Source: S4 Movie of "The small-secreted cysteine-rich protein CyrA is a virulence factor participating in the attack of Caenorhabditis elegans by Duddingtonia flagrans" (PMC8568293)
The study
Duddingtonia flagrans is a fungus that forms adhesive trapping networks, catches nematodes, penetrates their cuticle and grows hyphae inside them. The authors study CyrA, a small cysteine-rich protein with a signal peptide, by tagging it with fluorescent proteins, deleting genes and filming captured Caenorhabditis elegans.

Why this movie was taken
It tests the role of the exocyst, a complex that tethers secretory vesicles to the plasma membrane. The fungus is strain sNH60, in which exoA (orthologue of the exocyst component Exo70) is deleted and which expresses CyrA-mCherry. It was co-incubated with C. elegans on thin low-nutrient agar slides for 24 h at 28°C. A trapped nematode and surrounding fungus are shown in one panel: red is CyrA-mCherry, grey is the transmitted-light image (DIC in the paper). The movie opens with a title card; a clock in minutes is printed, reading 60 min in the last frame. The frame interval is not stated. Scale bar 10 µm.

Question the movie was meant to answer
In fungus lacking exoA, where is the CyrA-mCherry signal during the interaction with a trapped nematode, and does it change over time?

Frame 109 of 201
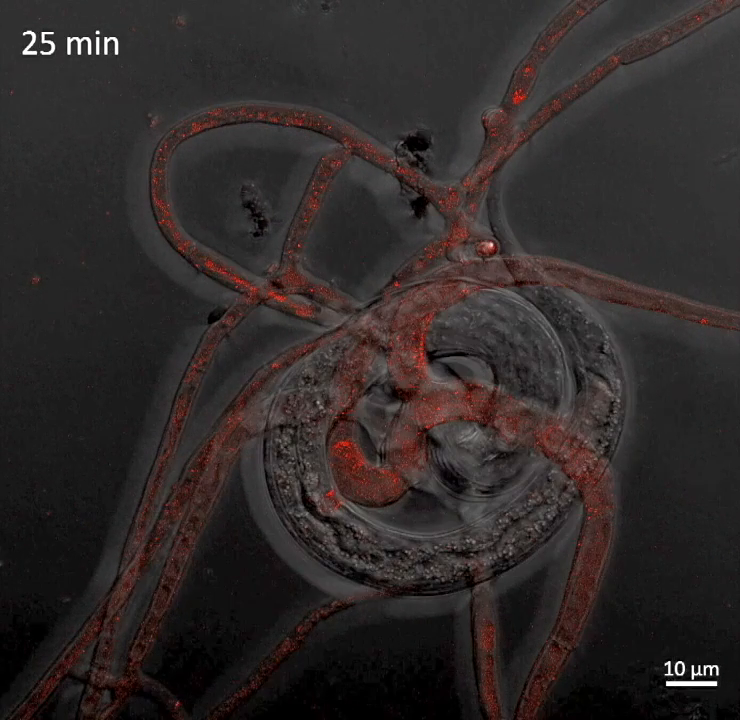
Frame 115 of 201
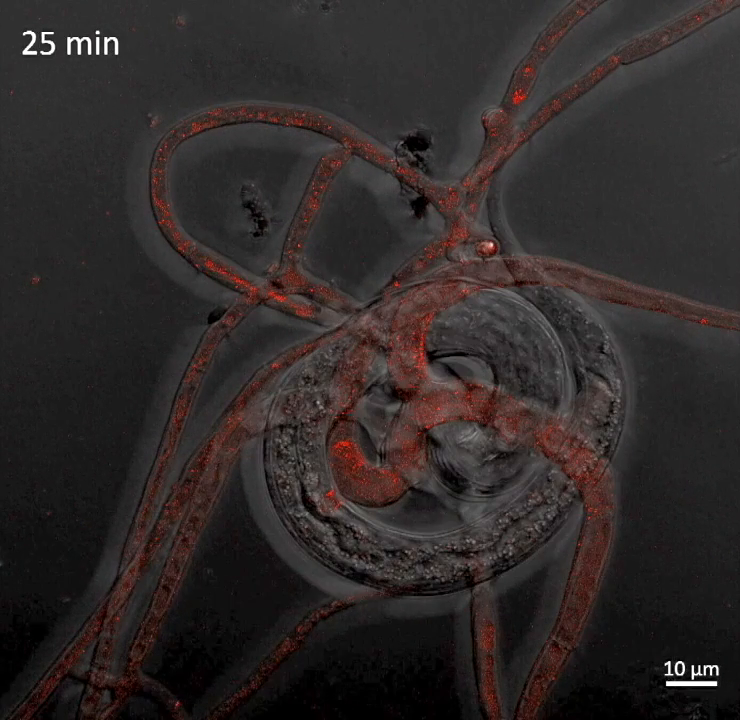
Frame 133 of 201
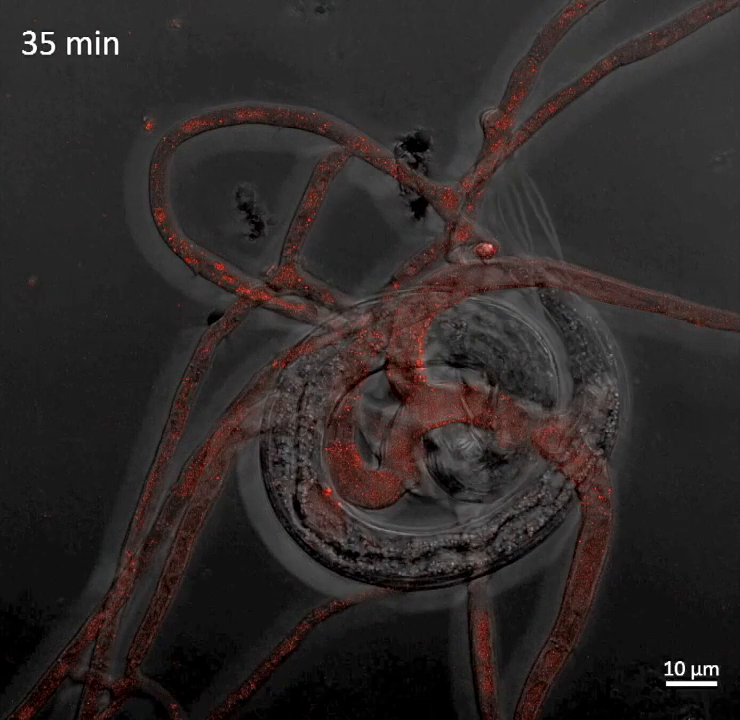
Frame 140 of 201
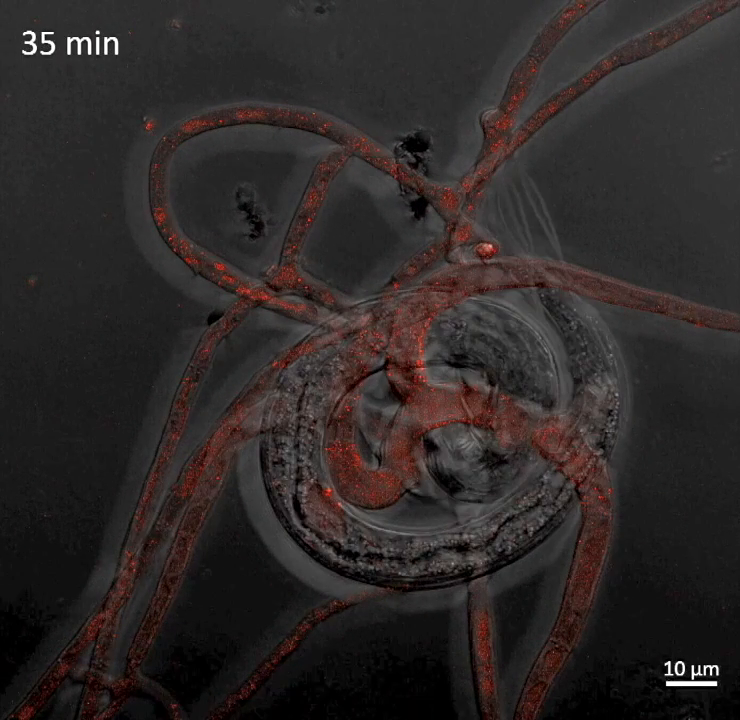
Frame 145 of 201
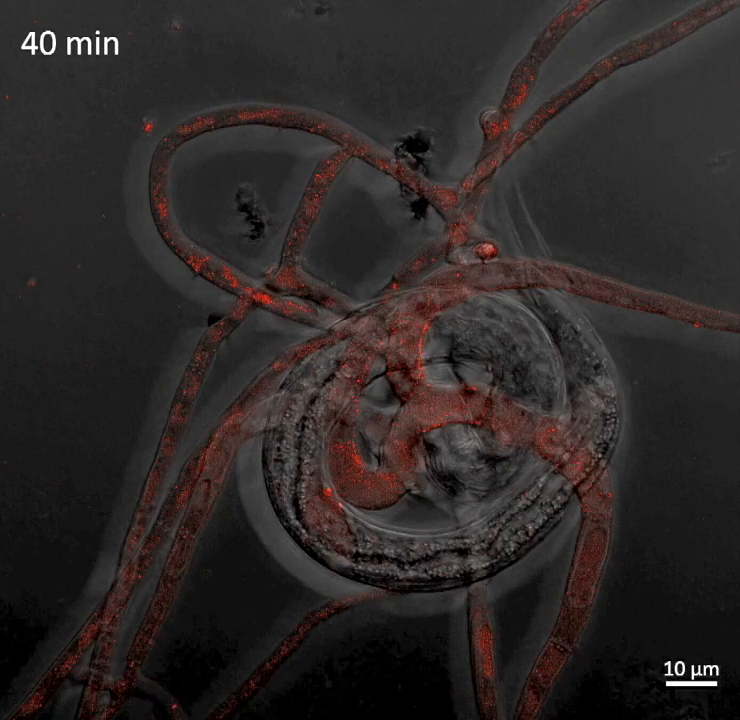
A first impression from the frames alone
A bright CyrA spot with a weaker partner stays fixed at the entry neck, as if a collar were cut in section. Seen: CyrA remains concentrated at the base from 25 min, and a second, weaker spot about 3 µm away is clear from 35 min. Both hold position at nearly constant brightness while the internal front moves tens of micrometres away. Carriers in transit would be expected to change over these 5 min steps, as clusters elsewhere do. Inference: CyrA is retained in a ring or interfacial deposit around the cuticle pore, or that pool is constantly replenished. It could seal the wound or be a local secretion zone.

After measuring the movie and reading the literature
Fungal protein lingers around its hole in worm
In the one worm filmed, after the fungus bores in, two bright marks of the protein CyrA stay on either side of the entry hole for at least 35 minutes while the fungal thread grows on inside; the authors already describe and show this.

The two spots are real, and the paper already shows them. The evidence is one entry site in one worm, with both spots resolved in 8 of 8 images from 25 to 60 min. No test that would establish a closed ring or its location (Z-stack, FRAP, dyes, untagged control) can be run on this movie, and none of the 3 other movies gives a clean side view of an entry neck.

CyrA-mCherry first gathers as one focus where the curled trap cell presses on the worm (10-15 min), becomes a small ball as the fungus enters (20 min), then appears as two spots flanking the neck. They are 2.6 µm apart at 25 min and 3.6 µm at 45-55 min. The brighter varies by about 5% and has the highest contrast of 15 maxima that could be followed throughout. Meanwhile red inside the worm extends from about 4.5 to at least 29 µm from the neck.

The first reader needs correcting on three points. The partner is separate from 25 min, not 35. It is not constant: its peak goes from 71-74 to about 100, although after subtracting the surroundings the change is only from about 40 to 50-59. And holding position is not special: many specks elsewhere persist, and registration to the cuticle did not reduce the spots' 1-1.7 µm displacement.

The best explanation is a rim around the pore seen in side view. Its strongest support is not in the movie but in Fig 3A, where wild-type CyrA-mCherry makes complete rings at two entry points. So a rim is not peculiar to the mutant; it probably stands out here because the bulb is dim. Retention, renewal, wound sealing and local secretion remain untested.

The S4 legend, Results, Discussion and Fig 5F describe signal at the outer rim of the entrance site, and Fig 5F prints both spots from this worm. The authors liken it to Exo70 at the rice blast appressorial ring. The nearest other result is NipA in the same fungus, which goes from one spot to a pore-like ring at the entry site. Verticillium secreted proteins ring the hyphal neck and weaken without Exo70, and Arthrobotrys septins and actin ring the bulb base.

What is left as new is a set of numbers from one worm. One side note: the paper calls CyrA not visible inside the worm at 60 min, but dim red there (36) is close to the trap cell's level (38.5). Low interest.

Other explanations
1. Two unrelated intracellular clusters. For: 13 other maxima also last through all eight images, and about half of all maxima have a neighbour in the next image; no demonstrated locking to the cuticle. Against: origin from one focus, place on both sides of the neck, wild-type rings in Fig 3A. About 12%.
2. Refractile or autofluorescent cuticle, or bleed from the grey channel. For: the partner lies on the bright cuticle line with a small grey peak at the same place; no untagged control. Against: green/blue subtraction leaves it; the bright spot has no grey peak; the red-only panel of Fig 5E at 60 min has signal at the neck; no focus there at 0-5 min. About 5%, mostly for the partner.
3. Simply more fungal cytoplasm in the light path. For: trap, neck and hypha overlap. Against: the bright spot's peak is about 3 times the trap-cell median of 39-49; the partner's is only about 1.5-2.5 times. About 3% as sole cause.

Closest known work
PMC8568293 (opened, source): same worm, same spots, same reading as outer rim of the entry site; only measurements are added here.
PMC11237121 (passages opened), NipA in the same fungus: accumulates in one spot, then forms a pore-like ring at the penetration site and stays outside while CyrA fills the bulb. Same sequence and site; different protein, exocyst intact.
PMC5362242 (passages opened), Verticillium dahliae: secreted proteins ring the hyphal neck; deleting VdExo70 reduces it; FRAP done. Differs: plant pathogen.
PMC13679648 (passages opened), Arthrobotrys oligospora: septins and actin ring the base of the infection bulb; a possible scaffold, CyrA not shown in the passages read.
PMC12377627 (passages opened), TrsA: uses CyrA in the bulb as a penetration marker; nothing on a neck rim in the passages read.
Left as new: only the spacing and brightness numbers from one worm.

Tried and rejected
Whole-frame maxima tracking as a null: persistence alone is common, so the claim must rest on position and origin. Registration to three patches, two ways: residual motion was not lower than unregistered motion, so my earlier statement that the spots move with the cuticle is withdrawn. Partner growth: reduced after local background subtraction. S3 red spot as a wild-type repeat: rejected. S1: neck unreadable beside bright bulbs. Brefeldin movie as negative control: no penetration.

